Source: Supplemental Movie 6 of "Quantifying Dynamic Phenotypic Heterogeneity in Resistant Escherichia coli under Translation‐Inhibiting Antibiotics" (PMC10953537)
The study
The authors grow a resistant E. coli K-12 strain in several concentrations of chloramphenicol, an antibiotic that inhibits translation, and follow single cells by time-lapse microscopy, measuring gene expression, cell area and division cycle time.

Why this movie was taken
It is one of two fluorescence recordings of micro-colonies in 0.8 mM chloramphenicol, below the 1.0 mM minimum inhibitory concentration. The strain is cspC-YFP(::cat): yellow is YFP fused to the stress-response gene cspC and reports its expression; cat encodes the enzyme that detoxifies chloramphenicol. Cells lie under an agarose pad in a flow chamber at 37 °C, supplied with M9 medium plus drug, and are imaged with a 100× oil objective. Single fluorescence panel, no bright field. The methods give one image every 12 min for 30–35 h; the span of this file is not stated. No clock or scale bar.

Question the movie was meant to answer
How do growth, division, cell shape and YFP brightness of individual cells in a micro-colony behave over time under the antibiotic?

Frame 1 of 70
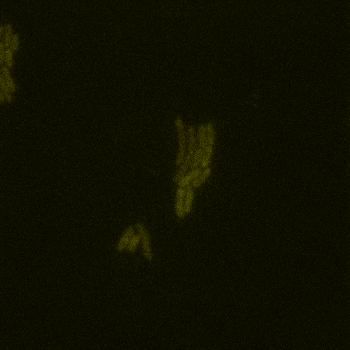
These E. coli are set up as a contest between a drug that stops protein synthesis and an enzyme that must itself be synthesised to remove it. Chloramphenicol enters the cells and binds the large ribosomal subunit, blocking peptide-bond formation, while the cat product acetylates the drug so that it no longer binds. In other resistant strains, this makes a feedback loop: a cell that translates well makes more enzyme and clears more drug, whereas a slowed cell can fall further behind, so sister cells may diverge. CspC, an RNA-binding protein of the cold-shock family, carries the YFP; its brightness reflects synthesis set against dilution by growth, so a brighter cell need not be transcribing more cspC.

The cells have already divided before recording began, because they lie in small clusters rather than singly: one of several long rods packed side by side with shorter rods at one end, one of a few short rods splayed apart, and a third cut off by the field edge. All express CspC-YFP weakly and fairly evenly, with no obvious bright outlier. Rod length varies, but blurred borders make division state uncertain. One frame cannot show growth rate, or how long the drug has been acting.

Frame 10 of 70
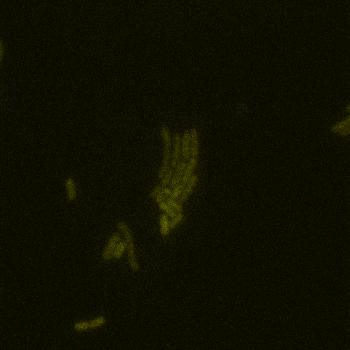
The cells keep growing under the drug, so translation is slowed but not stopped: enzyme made by the colony is probably holding intracellular chloramphenicol low enough for ribosomes to supply new protein. The central micro-colony lengthens modestly, and the slim outer rod of the small cluster extends by roughly a third. If frames are 12 min apart, that is under one doubling in about 1.8 h, far slower than typical drug-free growth.

At the lower end of the central colony, the two parallel rods give way to a jumble of short, obliquely packed cells. Division and buckling of elongating cells against their neighbours probably both contribute, while the upper rods stay long and aligned. CspC-YFP stays weak, without a clear rise, so new synthesis roughly keeps pace with dilution.

Two isolated rods appear suddenly at full size; they were probably carried in or came into focus rather than born here. The edge cluster's loss reflects field drift, not death.

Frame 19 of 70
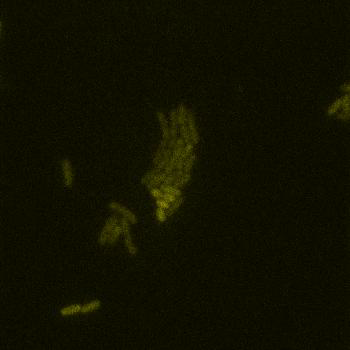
The colony now begins to split into subpopulations: CspC-YFP rises in the short, jumbled cells at the lower tip of the central micro-colony, while the long aligned rods behind them stay dim. The contrast builds gradually and persists, with a fairly sharp border, so neighbours sharing the same medium now differ. Closely related cells may have inherited a similar state. Higher CspC-YFP synthesis, reduced dilution if the tip cells grow more slowly, or cells piling over one another could each explain the rise.

The cells still grow steadily. Both isolated rods lengthen by roughly a quarter, implying doubling in about 5 h if frames are 12 min apart, and the brighter lower one keeps pace with the dimmer upper one. The lower rod, smooth on arrival, opens a clear midcell gap, so it has divided or is about to. In the small cluster, the slim outer rod bends sharply into two segments, probably as daughters separate and elongation pushes them against their neighbours.

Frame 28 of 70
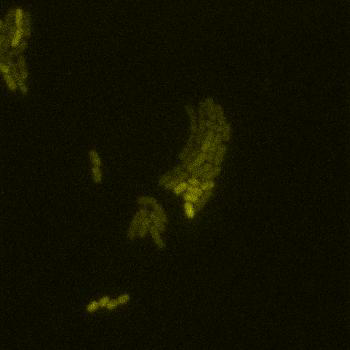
The cells keep growing and divide as they do so. In the lower isolated pair, each rod constricts at midcell, leaving a zigzag of four short cells; the chain gains under a tenth in end-to-end length, but the zigzag hides growth, since its area rises by about a fifth. The dimmer isolated rod also enlarges by about a fifth and gains a midcell constriction. The brighter lineage is therefore not the slower-growing one here. CspC-YFP per area rises by roughly a fifth to a quarter in both, so synthesis must be outrunning dilution.

At the tip of the central micro-colony, bright short cells now stand out singly, each fairly evenly filled, beside a dim neighbour on the flank. This weakens piling-up as the explanation and favours real differences between cells. The colony grows by about 15%, equivalent to doubling in roughly 9 h at the stated interval, so drug-limited protein supply is probably still restraining growth.

The edge colony, more fully exposed by field drift, has bright cells lined up among dim ones. Its cells were weak and even at the start, so bright states are not confined to jumbled tips and may follow lineage.

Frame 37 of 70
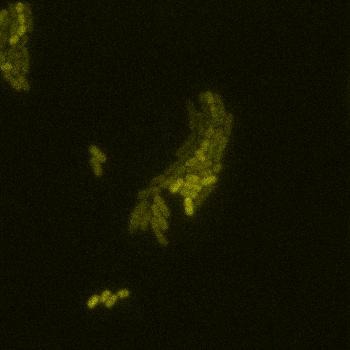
The central micro-colony spreads on its dim side: cells on its flank push outward until they meet the small cluster, which also spreads toward them, and the gap closes. The bright cells grow as well, but slowly. The cell at the tip lengthens only slightly, and the four-cell chain, whose plump members separate and stagger, gains about an eighth in area without lengthening overall, while the dimmer isolated group gains about a fifth. Growth may therefore be slowing first in the brightest lineage.

Reduced dilution alone cannot explain the signal, because total CspC-YFP in the chain rises by about 40%. These cells are still translating, and probably make more reporter per unit of growth.

CspC-YFP also rises in a few cells within the aligned part of the central colony, so the bright state is arising outside the jumbled tip, beside dim neighbours. That argues against packing as its main cause. In the edge colony, a bright, rod-like file becomes a string of short bright segments, as expected if the state passes to daughters.

The upper isolated pair buckles as one cell slides alongside another, probably after separation at the constriction, so division continues under the drug.

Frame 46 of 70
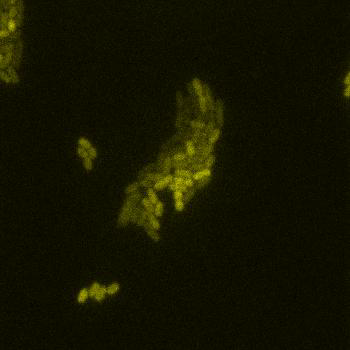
The high-CspC state now appears in the formerly dim small cluster. On the side facing the central colony, a file of short cells brightens gradually and resolves into separate segments, while the fanned cells beside it stay dim. Single bright cells also stand out within and along the flank of the central colony, as does a slim rod at its far end, though sharper focus may add to the contrast. Cells seem to enter this state lineage by lineage.

The bright cells keep growing while they brighten. The four-cell chain gains about a tenth in area and a further tenth or more in CspC-YFP per area, and the cell at the colony's tip lengthens and begins to notch at midcell. The dimmer upper group enlarges by about a fifth as it packs into four short cells, and brightens by about a quarter. Reporter synthesis therefore still outruns growth in both groups. The brightest lineage does grow more slowly, doubling in about 11 h against about 7 h for the upper group, so reduced dilution can contribute but is not the whole cause.

Dim cells fill part of the central colony's concave flank; its length increases by under a tenth, but its area by about 15%.

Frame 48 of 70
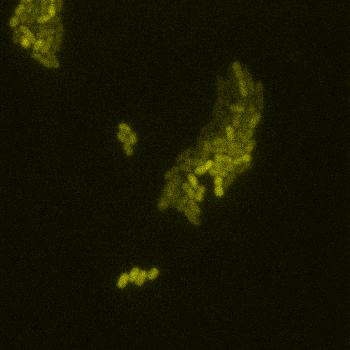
The cells hold their two states over this short interval, about 24 min if frames are 12 min apart. The central colony, four-cell chain and upper isolated group show no growth beyond a few percent. That is expected when doubling takes seven hours or more, so it does not show that any of these cells, bright or dim, have stopped. Bright cells beside the gap keep their CspC-YFP and short shape. One on the opposite flank looks dimmer, but YFP is normally stable and growth dilution is negligible here, so a focus change is likelier than a switch back.

Field drift now exposes more of the colony at the edge, where cells form a mosaic: bright short cells, singly and in small groups, sit both at the border and inside among dim neighbours. With the same drug supply, such mixing argues against a simple outside-to-inside gradient of drug or nutrients. It fits cells differing internally, perhaps in the balance between enzyme level and drug inhibition, with relatives sharing a state. CAT itself is not measured here, so that link remains a guess.

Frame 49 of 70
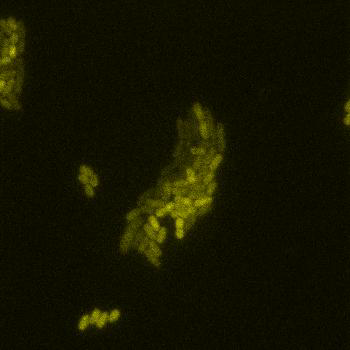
The cells show no measurable growth, division or switching of state over this single step, about 12 min at the stated interval, as expected when even the growing lineages need hours to double. The whole field shifts together, bringing a bright pair back into view at the far edge, so this is drift of the stage or pad rather than cell movement. Those two cells belong to a colony glimpsed early on as dim, longer rods, so a change to short, bright cells has happened there too.

CspC-YFP keeps the same pattern: bright short cells still border the gap, dim cells still fan out beside them, and the four-cell chain keeps its size and brightness. On the outer flank of the former small cluster, a cell that was blurred now stands out, and the upper isolated group again resolves into four cells. Recovery this fast, alongside sharper outlines elsewhere, fits refocusing better than new reporter synthesis, and supports the earlier view that brief dimming on that flank was not a switch back.

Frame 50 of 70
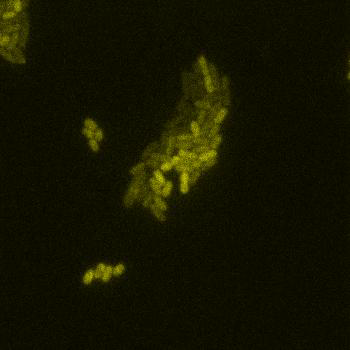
The cells again show no measurable growth, division or change of state over this single step, about 12 min if the stated interval applies. The central colony, four-cell chain and upper isolated group all keep their lengths and their spacing from one another while the whole field jumps, so the stage or pad moved and the cells stayed held under the agarose. The edge colony and far-edge pair are only partly cut off by this shift, not lost.

CspC-YFP keeps its mosaic: bright short cells line the gap beside dim fanned ones. The bright rod hanging from the central colony showed a midcell notch and now looks smooth. Division septa do not normally reverse, so slight defocus probably hides it, and the cell is likely still dividing or already two daughters. The small brightness gain in cells facing the gap is within such flicker, so it is no evidence of new reporter synthesis.

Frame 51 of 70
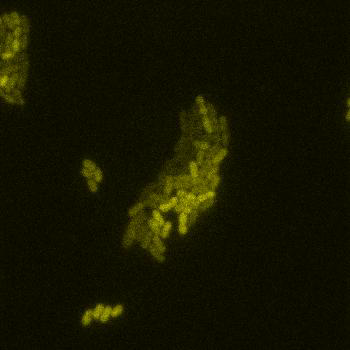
The cells show no measurable growth, division or switching over this step, about 12 min at the stated interval. The central colony, four-cell chain and upper isolated group keep their lengths and mutual spacing while the whole field jumps back, bringing more of the edge colony and both far-edge cells into view again. The agarose therefore still holds the cells in place, and the drug-limited lineages grow too slowly for one interval to reveal it.

CspC-YFP keeps its mosaic, with bright short cells around the gap, dim fanned cells beside them, and bright cells among dim neighbours in the edge colony. The bright rod hanging from the central colony again hints at a constriction, which supports defocus as the reason it looked smooth before, though separation of daughters cannot be confirmed. The upper isolated cells now blend together slightly, but their group outline is unchanged, so this is not fusion or loss of a cell.

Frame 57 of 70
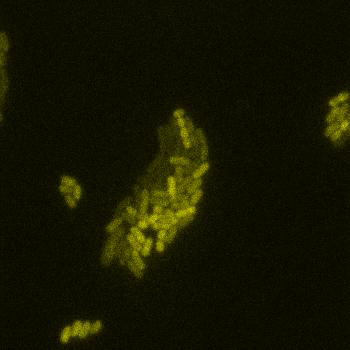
The bright cells keep growing and completing divisions. The rod hanging beside the gap develops a notch that now persists and resolves it into two short cells, bearing out the earlier reading that it was dividing. The bright file at the colony's far end also becomes beaded, though sharper focus may help. Because such cells divide after little elongation, their daughters are short.

A short cell in the dim flank facing the upper isolated group gradually emerges with higher CspC-YFP and stays visible, so another cell has probably entered the bright state, although sharper focus contributes. Over about 72 min at the stated interval, the upper group and the joined central colony each gain about a tenth in area, and the four-cell chain only a few percent. That keeps the colony near a doubling time of 8 h and the brightest lineage slower, but none of these groups is arrested.

A large field jump shows that the "far-edge pair" belongs to a larger micro-colony, last seen this fully as dim, elongated rods and now made of short cells of varied brightness.

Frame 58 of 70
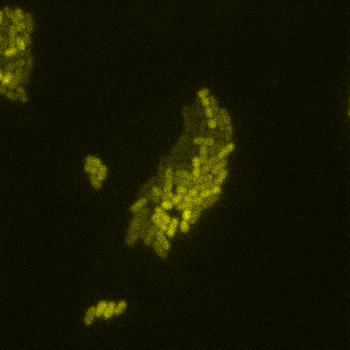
The cells hold their states over this single step, about 12 min at the stated interval, with no measurable growth. The central colony, four-cell chain and upper isolated group keep their lengths and spacing while the whole field shifts, as expected for cells held under agarose and doubling over hours at most.

The two short cells beside the gap remain distinct, with a clearer notch between them, which supports the division reported earlier. A bright rod inside the central colony now also hints at a midcell constriction, but sharper focus could reveal one already there. The outermost cell of the chain looks dimmer and the upper isolated cells blend together; with stable YFP and negligible growth, uneven focus is likelier than loss of CspC-YFP or fusion.

The edge colony, back in view, again mixes bright short cells among dim neighbours, with many dim cells along its exposed border. Such persistence fits internal differences between cells better than unequal drug supply.

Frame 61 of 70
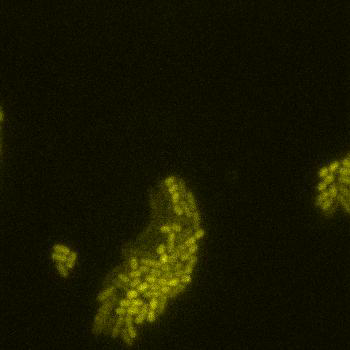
The bright cells beside the former gap close it, by local rearrangement together with growth. The opening narrows progressively over about 36 min at the stated interval to less than half its area, while the central colony keeps its length but gains several percent in area. The dividing pair on one side holds its place relative to the colony, and short cells on the other side swing round to occupy the space. Elongation, daughters pushing past each other and pressure from dim neighbours could all move them; which dominates is not resolved.

Several rods divide in this interval. The bright rod inside the colony that hinted at a midcell constriction becomes two slightly offset cells, a transverse rod near the dim flank splits into two, and a diagonal rod at the outer border separates likewise. Their outlines were already clear beforehand, so this is real division and not only better focus.

The upper group keeps four main cells but enlarges by nearly a tenth and broadens. A shift of the whole field carries the four-cell chain out of view, and exposes more of the opposite edge colony, whose short cells mostly express CspC-YFP moderately, with some dimmer.

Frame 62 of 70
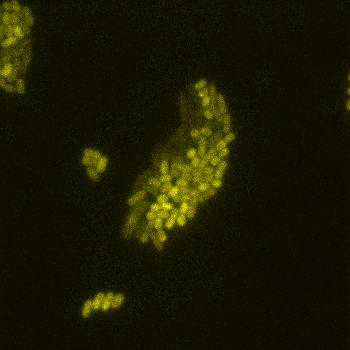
The cells show no measurable growth, new division or switching over this step, about 12 min at the stated interval, as expected when even the growing lineages need hours to double. The central colony and upper isolated group keep their sizes and mutual spacing while the whole field jumps. The four-cell chain comes back into view still as four short, staggered, evenly bright cells, so its absence was drift rather than lysis.

The bright file at the colony's far end now separates into distinct short cells at the same positions, so clearer focus probably reveals divisions already made. The former gap stays closed, supporting real rearrangement. Small dark pockets among the nearby bright cells could be spaces left by imperfect packing or very dim cells.

Dim cells along the concave flank keep low CspC-YFP beside bright ones, and the re-exposed edge colony is again a mosaic. The two states thus persist across colonies sharing the same medium, although CAT activity is still unmeasured.

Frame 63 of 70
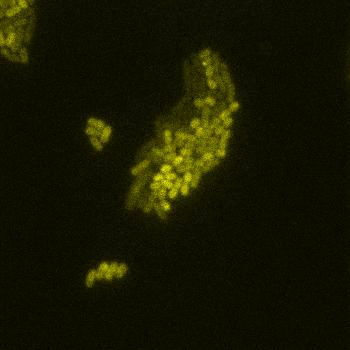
The cells show no measurable growth, new division or switching of state over this single step, about 12 min at the stated interval. The central colony, upper isolated group and four-cell chain keep their sizes and mutual spacing while the whole field jumps. The agarose thus still holds the cells in place, and their drug-limited growth remains too slow to register in one step. The edge colony is cut off further and the far-edge colony leaves view through this drift, not through loss of cells.

CspC-YFP keeps its mosaic, with the brightest short cells still clustered where the gap closed and dim cells still fanned out beside them. The chain's cells and the bright file at the colony's far end blur together and look slightly dimmer, but defocus explains this better than fusion or reporter loss. The dark pockets among the bright cells stay as dark as before. Light spreading from neighbours fills them to about the level of the dimmest cells, so empty spaces and very dim cells cannot be told apart here.

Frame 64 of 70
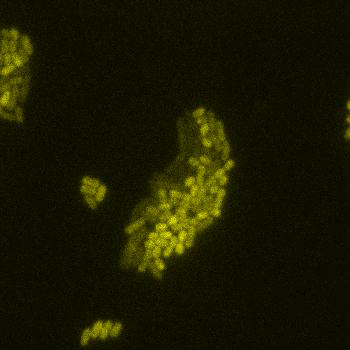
The cells show no measurable growth, new division or switching of state over this single step, about 12 min at the stated interval. The central colony, upper isolated group and four-cell chain keep their sizes and mutual spacing as the whole field jumps, so the agarose still holds them in place.

The chain's four cells and the short cells at the colony's far end separate clearly again, confirming that their blurring was defocus rather than fusion or loss of CspC-YFP. A small cell beside the dim fan, near the closed gap, also stands out more, but refocusing explains this better than reporter synthesis within one step. The pockets among the bright cells are unchanged.

The edge colony, more of it now back in view, still mixes brighter and dimmer short cells, and dim cells persist along the central colony's concave flank. The mosaic of expression states is therefore stable on this timescale.

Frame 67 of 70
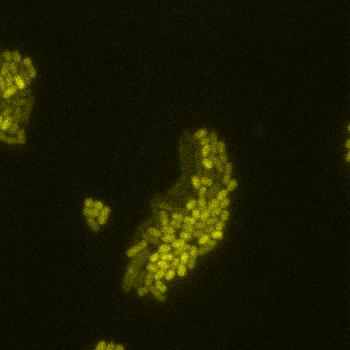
The cells hold their two states over these three steps, about 36 min at the stated interval. The central colony keeps its length to within about 1%, but its area and that of the upper isolated group each rise by about 3%. That is near the limit of what can be resolved, and is about what an 8 h doubling would give.

Sharper focus shows how short the cells have become. The short rod beside the dim fan, smooth before, now shows a midcell notch, and the bright patch where the gap closed resolves into individual, stubby, evenly filled cells. The upper isolated group now looks like at least six short units where four cells were counted; some may be unseparated daughters. These cells are dividing at roughly half the size at which their founder divided, while the group as a whole has gone on enlarging. Because the colony blurred just beforehand, these septa may be slightly older than this frame.

CspC-YFP keeps its mosaic, with dim cells along the concave flank, and the edge colony is equally mixed. The lower chain is merely cut off by drift.

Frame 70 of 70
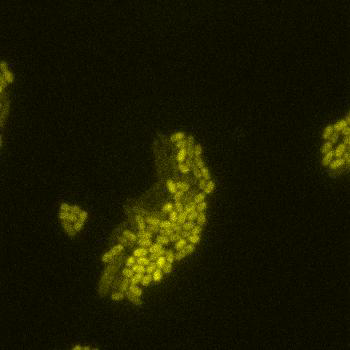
The cells end the recording in the same two states, still growing slowly: over about 36 min at the stated interval the central colony gains about 4% in area and the upper isolated group somewhat more. The notch in the short rod beside the dim fan persists, which supports real division. On the colony's outer flank, a dim, smooth rod becomes two brighter short cells, although uneven focus may have hidden an older septum. Slim dim rods at the far end of the concave flank push a little further along the bright file, so dim cells are probably elongating too.

The far-edge colony, back in view, consists largely of bright stubby cells with a few dim ones at its border. It began as dim, longer rods, so it has made the same change, and the proportion of states differs between colonies.

Across the movie, 0.8 mM chloramphenicol leaves both dim and bright cells growing, and the colony doubles in about 8 h. The brightest isolated lineage slowed most, yet it kept enlarging and accumulating CspC-YFP. High CspC-YFP therefore marks short, somewhat slower cells that are still translating, not arrested ones. Whether CAT-drug feedback sets the split, and whether CspC helps cause it, remains untested here.

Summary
These E. coli resist chloramphenicol by making CAT, which inactivates the drug, but CAT itself must be made by the ribosomes the drug blocks. At 12 min per frame the movie spans about 13.8 h; if it covers the stated 30–35 h, all times more than double. At the start the cells are long, aligned rods with weak, fairly even CspC-YFP, and they lengthen slowly (0–1.8 h). By 3.6 h, short cells at the central colony's tip brighten. By 5.4 h, the isolated rods have divided or constricted into short cells. At 7–9 h, bright lineages also arise inside the colony and in the small cluster, which dim cells have joined to it. By 12–13.8 h, brighter stubby cells predominate, with dim cells along the concave flank. Growth never stops: the joined colony doubles in area about every 8 h and the upper isolated group about every 7 h, while the brighter four-cell chain slows from about 5 h to about 11 h. Both isolated groups become roughly three times brighter per area while enlarging three- to fourfold, so their brightening needs continued synthesis; reduced dilution can only add to it.

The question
This movie answers it partly. The micro-colony grows slowly, keeps dividing, and turns from long rods (frame 1) into mostly stubby cells (frames 62 and 70). CspC-YFP rises overall but unevenly: tip cells and the isolated chain are bright in frame 37, more cells brighten by frame 51, and brighter cells predominate by frame 70. Bright cells are shorter, and the brightest isolated lineage grows more slowly, but it is not dormant, and brightness is graded rather than cleanly two-state. Group growth can be followed in the isolated cells; growth rates, cycle times and areas of single cells inside the colony cannot be read reliably, because cells overlap, focus varies and there is no bright field, clock or scale. Without an untreated control, none of these changes can be assigned to the drug alone.

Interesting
1. Cells divide at ever smaller size while still growing. In the upper isolated group, size at division falls by roughly half over about three rounds. The chain instead stops at four cells and its members plump up, so lineages differ. In the study's companion 0.9 mM colony, bright field also shows short bright cells beside long dim ones, so the shape contrast is probably real. Septation may be less restrained by the drug than elongation. I am fairly confident of the shortening, less so of its timing, given focus. Test it with a membrane dye, an FtsZ reporter and phase contrast.

2. Bright cells form files and patches beside dim neighbours, in all three colonies in view. Relatives may inherit a shared drug–enzyme balance. A model of another translation inhibitor shows how growth-dependent expression of resistance can split a population (PMC10988634), but which state here carries more CAT is unknown. Confidence is moderate for patchiness and low for the cause. Test it by tracking lineages with a CAT reporter and a constitutive second fluorophore, and by varying CAT level.

3. The concave-flank cells fade somewhat after about frame 50, while all around them brighten. Slim rods there push further along the colony late on, which fits dilution of CspC-YFP by elongation, but leaking, bleaching or focus could contribute. Confidence is low. Test it with propidium iodide, z-stacks, phase contrast and drug washout.

